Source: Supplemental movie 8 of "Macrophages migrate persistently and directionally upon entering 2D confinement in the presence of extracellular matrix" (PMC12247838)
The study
The authors load mouse bone marrow-derived macrophages into wells punched in a 1% agarose gel on a glass-bottom dish, film cells that crawl under the gel, and test how confinement, fibronectin and the Arp2/3 complex affect migration.

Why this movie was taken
It compares control and Arp2/3-deficient cells side by side. Wild-type macrophages carry a blue dye (CellBrite Blue); Arpc2-/- macrophages (tamoxifen-induced loss of an Arp2/3 subunit) carry CellTracker Green. Some blue dye can transfer, so green cells with faint blue still count as Arpc2-/-. Grey is relief contrast, 20x. The field is Zone 2, one field of view beyond the cell-well edge, on the (+) side, which faces the central source well loaded with 250 µg/mL fibronectin; the fibronectin is not shown. The source well's direction is not labelled in the frames. Single panel. These assays were imaged for 24 h, and the general interval given is 10 min; no clock is printed. Scale bar 100 µm.

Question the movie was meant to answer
How do wild-type and Arpc2-/- macrophages move under agarose on the side facing the fibronectin source, and do they differ?

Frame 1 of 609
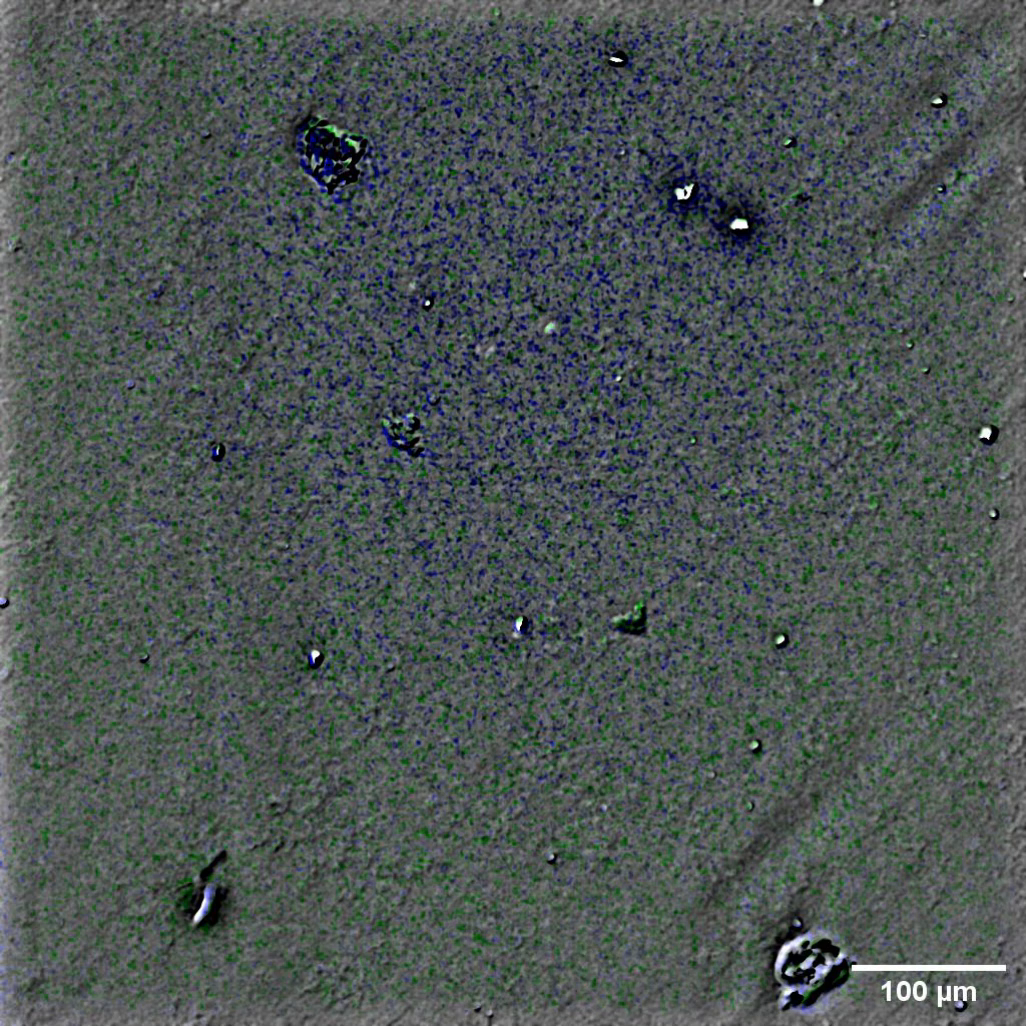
Macrophages entering this field must wedge themselves between glass and a soft 1% agarose roof, pushing the gel up as they crawl. In wild-type cells, Arp2/3 nucleates branched actin that drives broad lamellipodia. Arpc2-/- cells lack a subunit of that complex, so they must rely on linear actin from formins and similar nucleators, on myosin II contraction, or on pressure-driven blebs; in other studies such cells make thin, spiky protrusions. Fibronectin diffusing from the source well can adsorb to the glass and engage integrins, so it may guide cells through graded adhesion as well as through soluble cues. The mixed population tests whether each genotype can invade the confined space and move toward the source, under identical conditions.

At the start, this zone is essentially uncolonised. Neither dye marks a clear population of spread cells; both channels are mostly scattered background speckle, which is not evidence of cells. One small CellTracker-positive patch, about 20 µm across near the middle, could be an Arpc2-/- cell or a fragment. The few rough clumps, about 25 to 45 µm wide, and the small refractile bodies are probably debris or gel defects, though dead or rounded cells are possible. Migration therefore has to be judged from cells arriving later, and the direction of the source cannot be read from this frame.

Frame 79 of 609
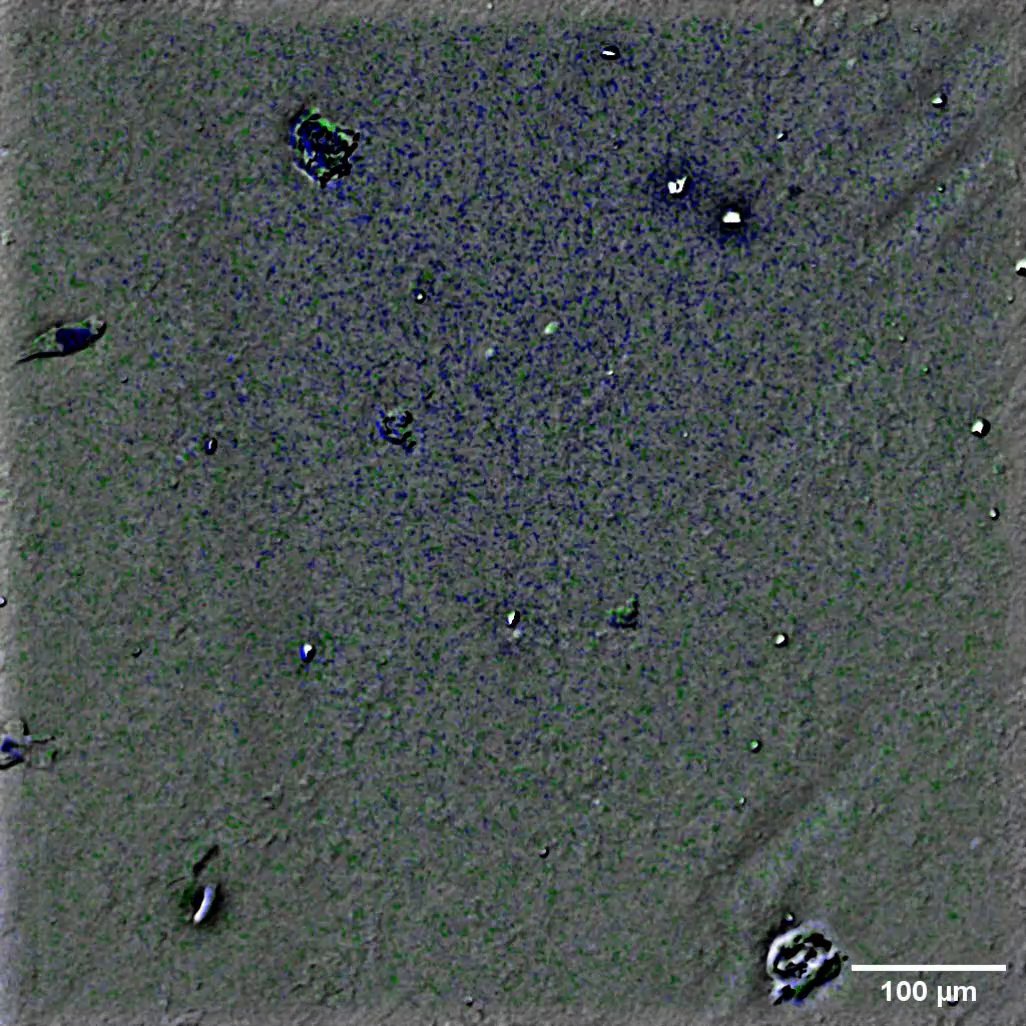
The first macrophages now invade this zone, both entering from the same side, which is probably the side of their loading well; the fibronectin source would then lie ahead of them. They arrive late in the interval. The farther one has put its front about 65 µm into the field within at most 13 frames. It is polarised, with a broad body ahead and a tapering tail trailing toward the edge, as expected if actin-driven protrusion leads while myosin II retracts the rear. The second is only partly inside and sends short, irregular projections forward.

Both carry CellBrite Blue in the cell body with only sparse CellTracker flecks, so they are probably wild-type. Two pioneers cannot establish a genotype difference or chemotaxis.

The rough clumps and the small CellTracker-positive patch shift together by only about 6 µm, so this is drift rather than crawling. That makes the patch more likely a fragment or an immobile cell than a migrating Arpc2-/- macrophage.

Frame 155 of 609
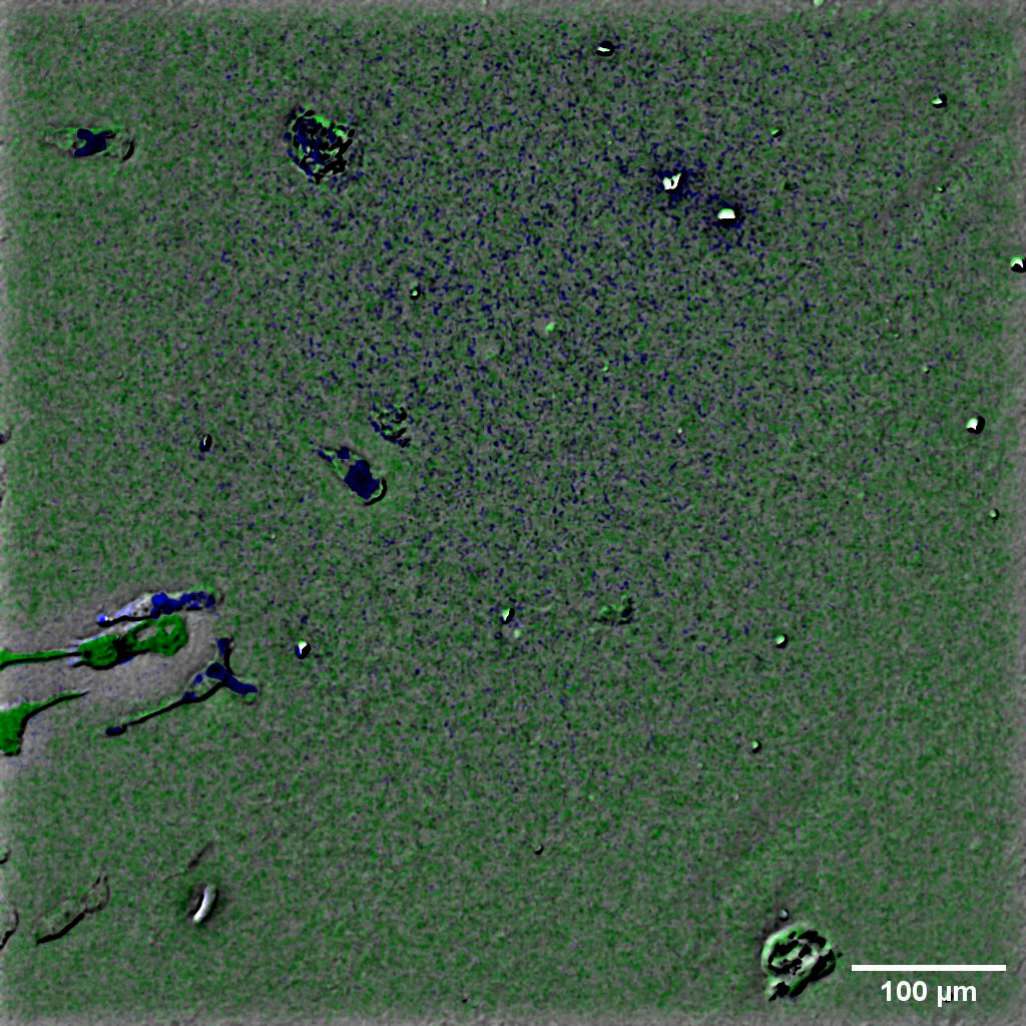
Both genotypes now invade from the same side, but wild-type cells still lead. The first pioneer covers roughly 200 µm along a bent path: it loses its elongated shape, turns sideways, then re-polarises forward and speeds up over the last 13 frames. Its front is probably being rebuilt as actin growth shifts around the cell edge. The second extends a body about 90 µm long, with a thin tail and a forked front, consistent with competing protrusions and slow rear release.

Arpc2-/- cells first appear as a smooth, rounded body at the edge. They withdraw or remain mostly outside before entering as blunt lobes on long, thin processes. In the last 13 frames, one Arpc2-/- front advances about as far as its wild-type neighbour, roughly 65 µm, so losing Arp2/3 does not prevent confined advance. Neighbours may have eased entry by lifting the gel, though this is a guess. The field-wide CellTracker haze is background, not cells.

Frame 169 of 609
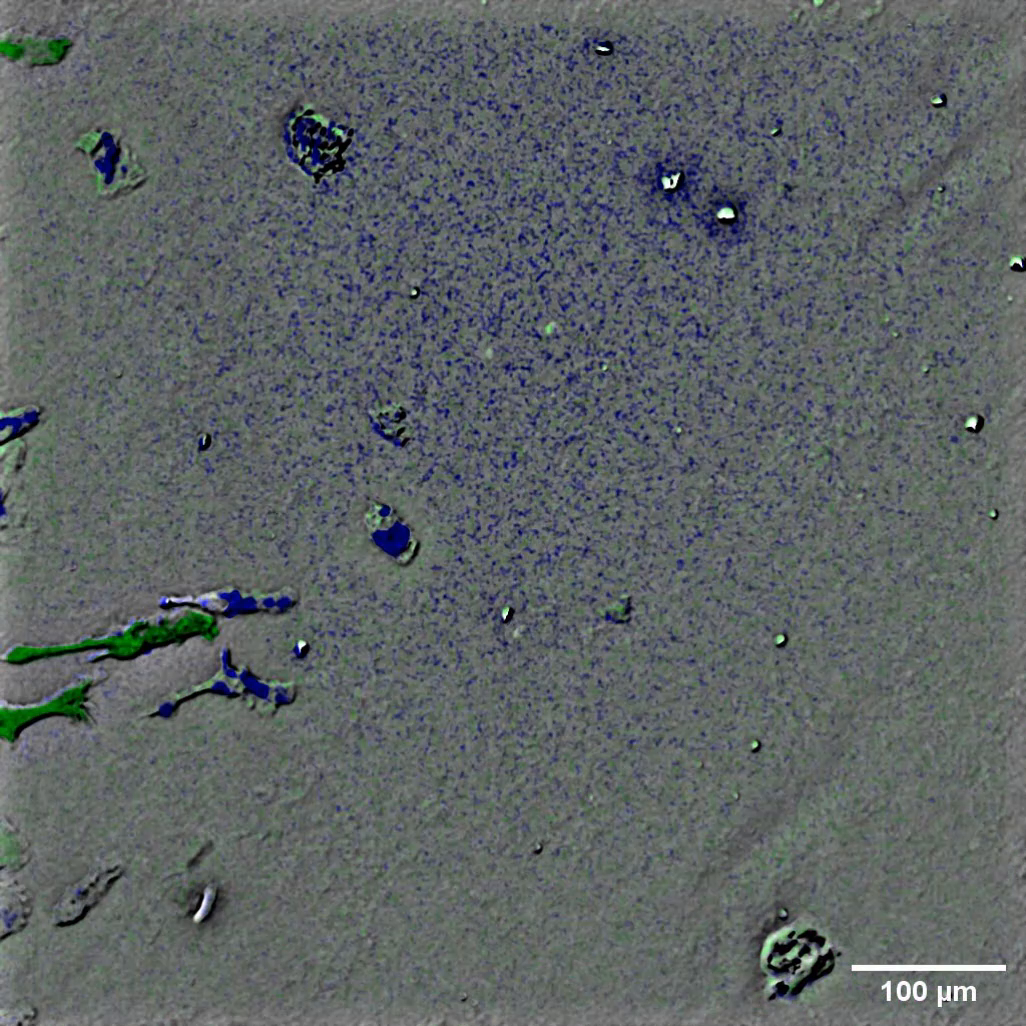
Wild-type cells now keep front and rear in step, while the lead Arpc2-/- cell advances more slowly. The slender wild-type cell beside it moves its front about 50 µm and its rear about 40 µm, so protrusion and myosin-driven tail release are probably well coupled. The forked wild-type cell spreads a thin, dye-poor sheet on its forward arm and pulls in its tail, but still holds the side arm. The lead Arpc2-/- front gains only about 20 µm, so its earlier parity with its neighbour has not lasted, and its long tail has only just entered the field.

The second Arpc2-/- cell changes from a pointed process to a fan of spikes with little net gain, as expected if formin-type linear actin replaces branched networks. Yet another Arpc2-/- cell enters elsewhere as a blunt lobe about 45 µm long.

The central wild-type cell shortens its tail and travels about 45 µm mostly sideways to the entry direction, which argues against uniform steering toward fibronectin.

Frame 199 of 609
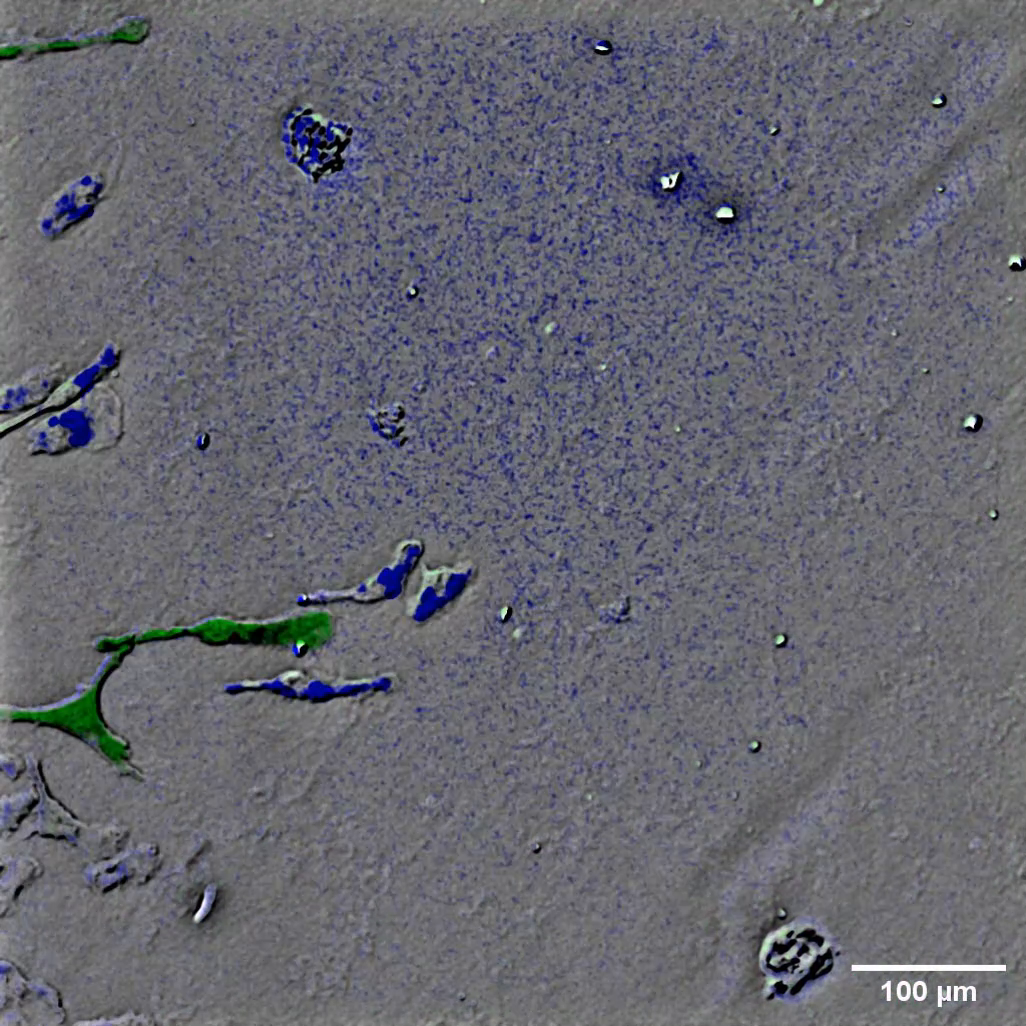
The lead Arpc2-/- cell shifts from stretching to whole-cell movement. Its front gains about 30 µm over the first 20 frames while the tail moves only about 12 µm, then both advance about 45 µm in the last 10. Probably myosin tension builds until rear adhesions give way. This burst outpaces the outward progress of the slender wild-type neighbour (about 20 µm), so its slower advance noted earlier was temporary. Its front is now a smooth, blunt lobe, so Arp2/3 loss does not always give spikes here; formin-built actin or pressure could fill it.

The second Arpc2-/- cell splits its fan into two spike-tipped arms, one touching the leader's tail, and its body barely enters, as if the arms pull against each other. The forked wild-type cell instead quickly retracts its side arm and moves on as one narrow body.

The slender wild-type front turns aside on meeting the central cell, perhaps through contact repulsion, which also limits its outward gain. Another wild-type cell drifts about 40 µm, mostly sideways and only about 20 µm back toward the entry side, so steering is not uniform.

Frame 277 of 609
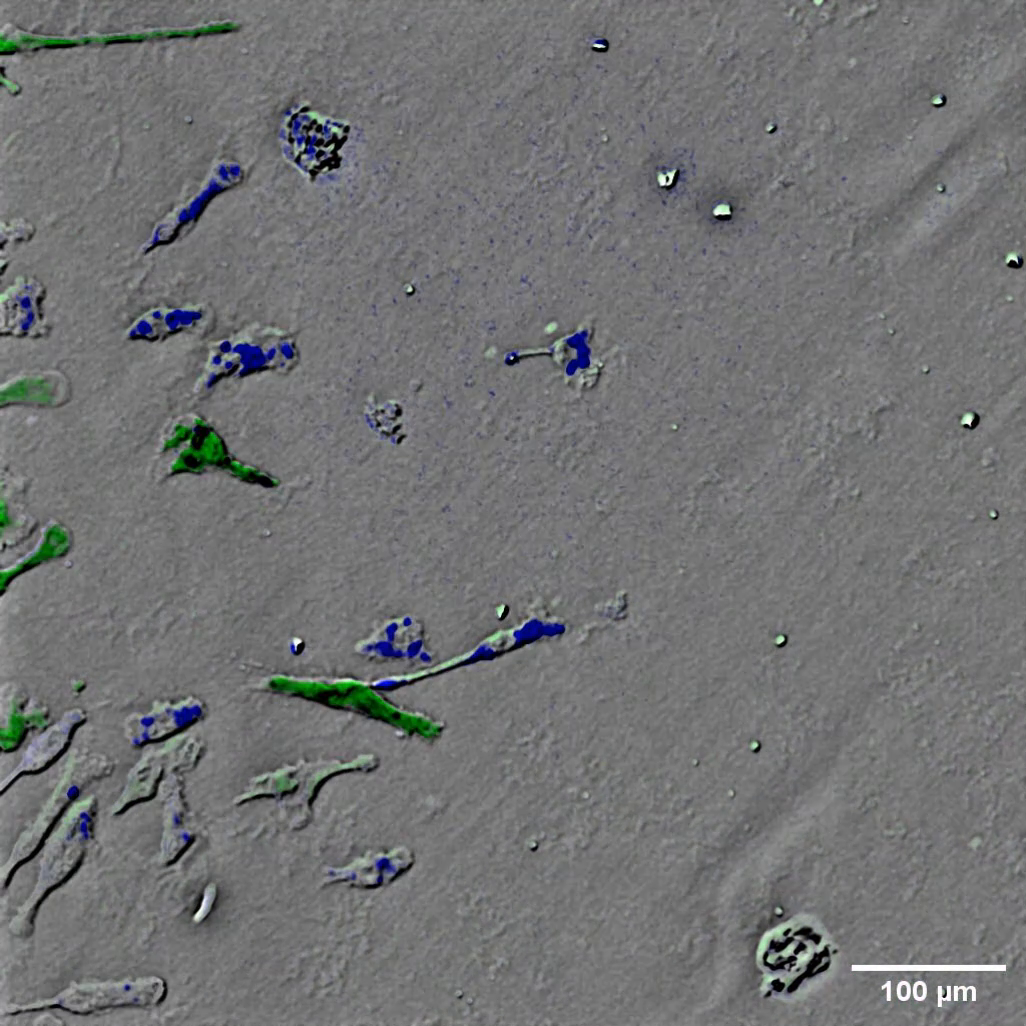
Arpc2-/- macrophages now travel as whole cells once they resolve competing fronts. The leader's blunt front first splits into two arms, one reaching a wild-type cell. The sideways arm then swells into a smooth lobe, the old tail and other arm let go, and the cell glides away as a rod before branching again. It ends about 110 µm sideways and 75 µm back toward the entry side. The second cell's body barely advances until it loses its side arm and frees its rear. It then moves about 155 µm behind a spiky front, supporting the earlier idea that its arms pulled against each other. Both probably depend on myosin II to break old adhesions.

Another Arpc2-/- cell instead extends one straight process, which stalls and slightly retracts while its body stays at the edge.

Wild-type behaviour also varies: one cell advances about 110 µm with its rear close behind, another veers sideways, and the central cell rounds up and creeps backward. Neither genotype shows uniform steering.

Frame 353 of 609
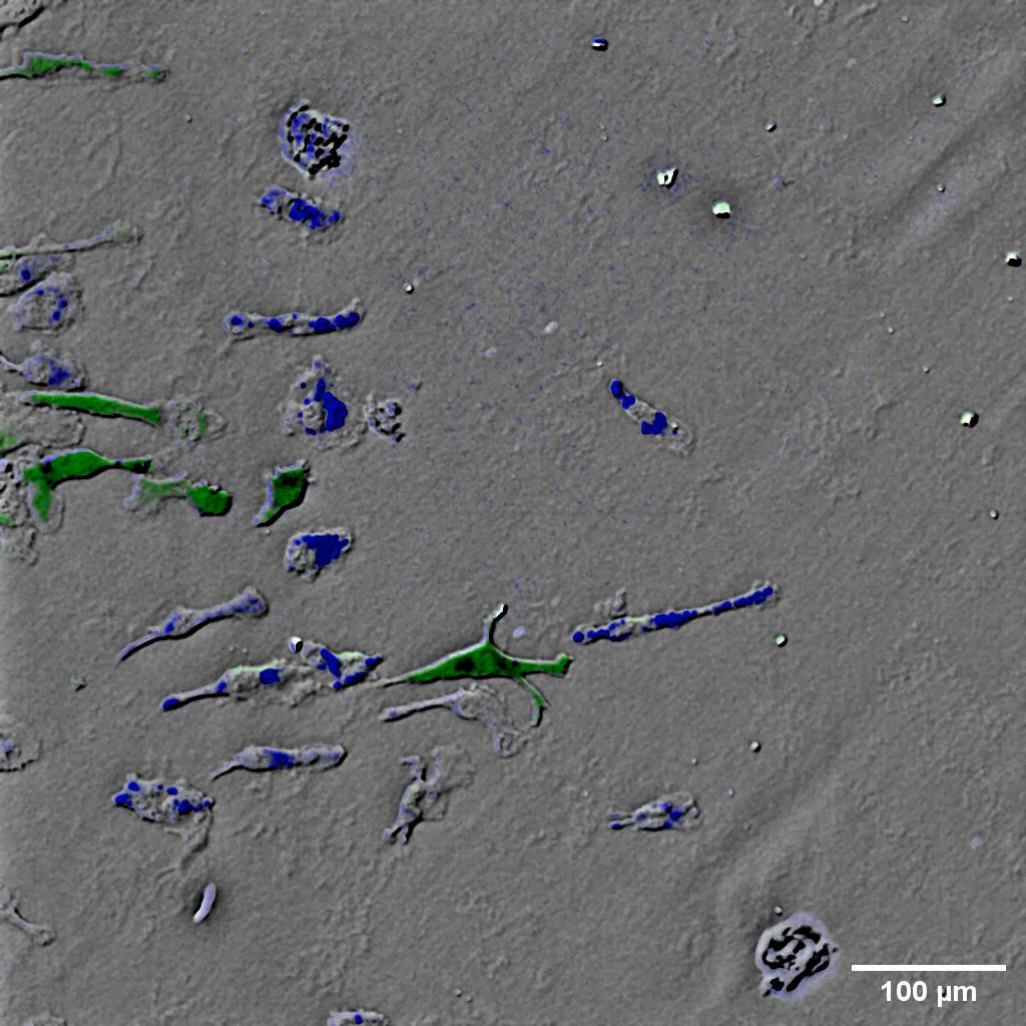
Wild-type macrophages now sustain outward movement away from the entry side. The farthest one first lets go of its long tail, then moves front and rear about 135 µm each, ending as a narrow rod, so protrusion and rear release are well coupled. A more compact wild-type cell keeps pace, covering about 185 µm. Another near the entry side travels about 150 µm, outward and sideways in similar measure. The central cell does not join them: it creeps about 25 µm farther back and presses against the flank of an Arpc2-/- cell.

Arpc2-/- cells also cover ground, but with more reversals. The rod-shaped one slips its front back about 35 µm and forks, then repolarises beside the central cell and advances about 80 µm. It ends with three thin arms, as if fronts built without branched actin compete again. The former leader backs up about 70 µm behind a broad lobe on its entry-side end, leaving its spiky end to trail, so it has swapped front for rear. The straight process retracts out of the field. Yet two newcomers advance roughly 80 to 140 µm, touching and then separating.

The outward bias is clearer than before, but dispersal from a crowded edge could produce it as well as fibronectin.

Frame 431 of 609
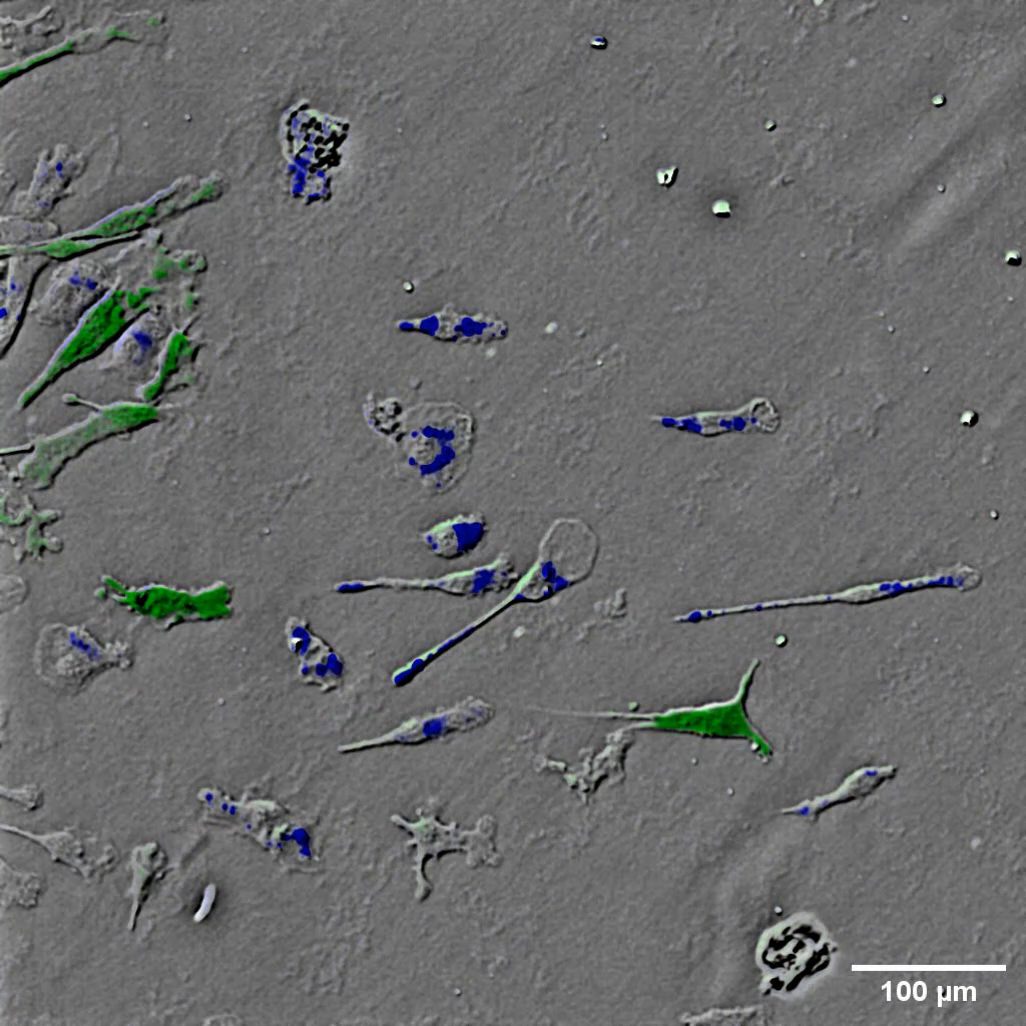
Individual cells now separate mainly by how well they coordinate protrusion with rear release, and genotype does not divide them cleanly. The farthest wild-type cell pushes its front about 130 µm outward while its tail follows by only about 70 µm, so it stretches to roughly 200 µm. Its earlier tight coupling has slipped, probably because rear adhesions hold. The compact wild-type cell moves both ends about 120 µm. From a tangled, probably two-cell wild-type cluster, one cell breaks away and twice throws out a smooth, dye-poor front. The first is gone ten minutes later; the last, about 37 µm wide, has swollen from a small ruffle within ten minutes. A branched-actin lamellipodium could do this, but the smooth rounded rim also fits a pressure-driven protrusion.

The three-armed Arpc2-/- cell retracts its arms, becomes a rod and advances about 120–150 µm, rivalling wild-type cells. It then forks again, trailing a thin tail: arm competition interrupts its polarity but does not prevent sustained travel.

Other Arpc2-/- cells lag near the entry side. One retreats about 75 µm. Another detaches sideways, briefly forms a thin, rounded front, then turns outward, so smooth fronts do not identify genotype.

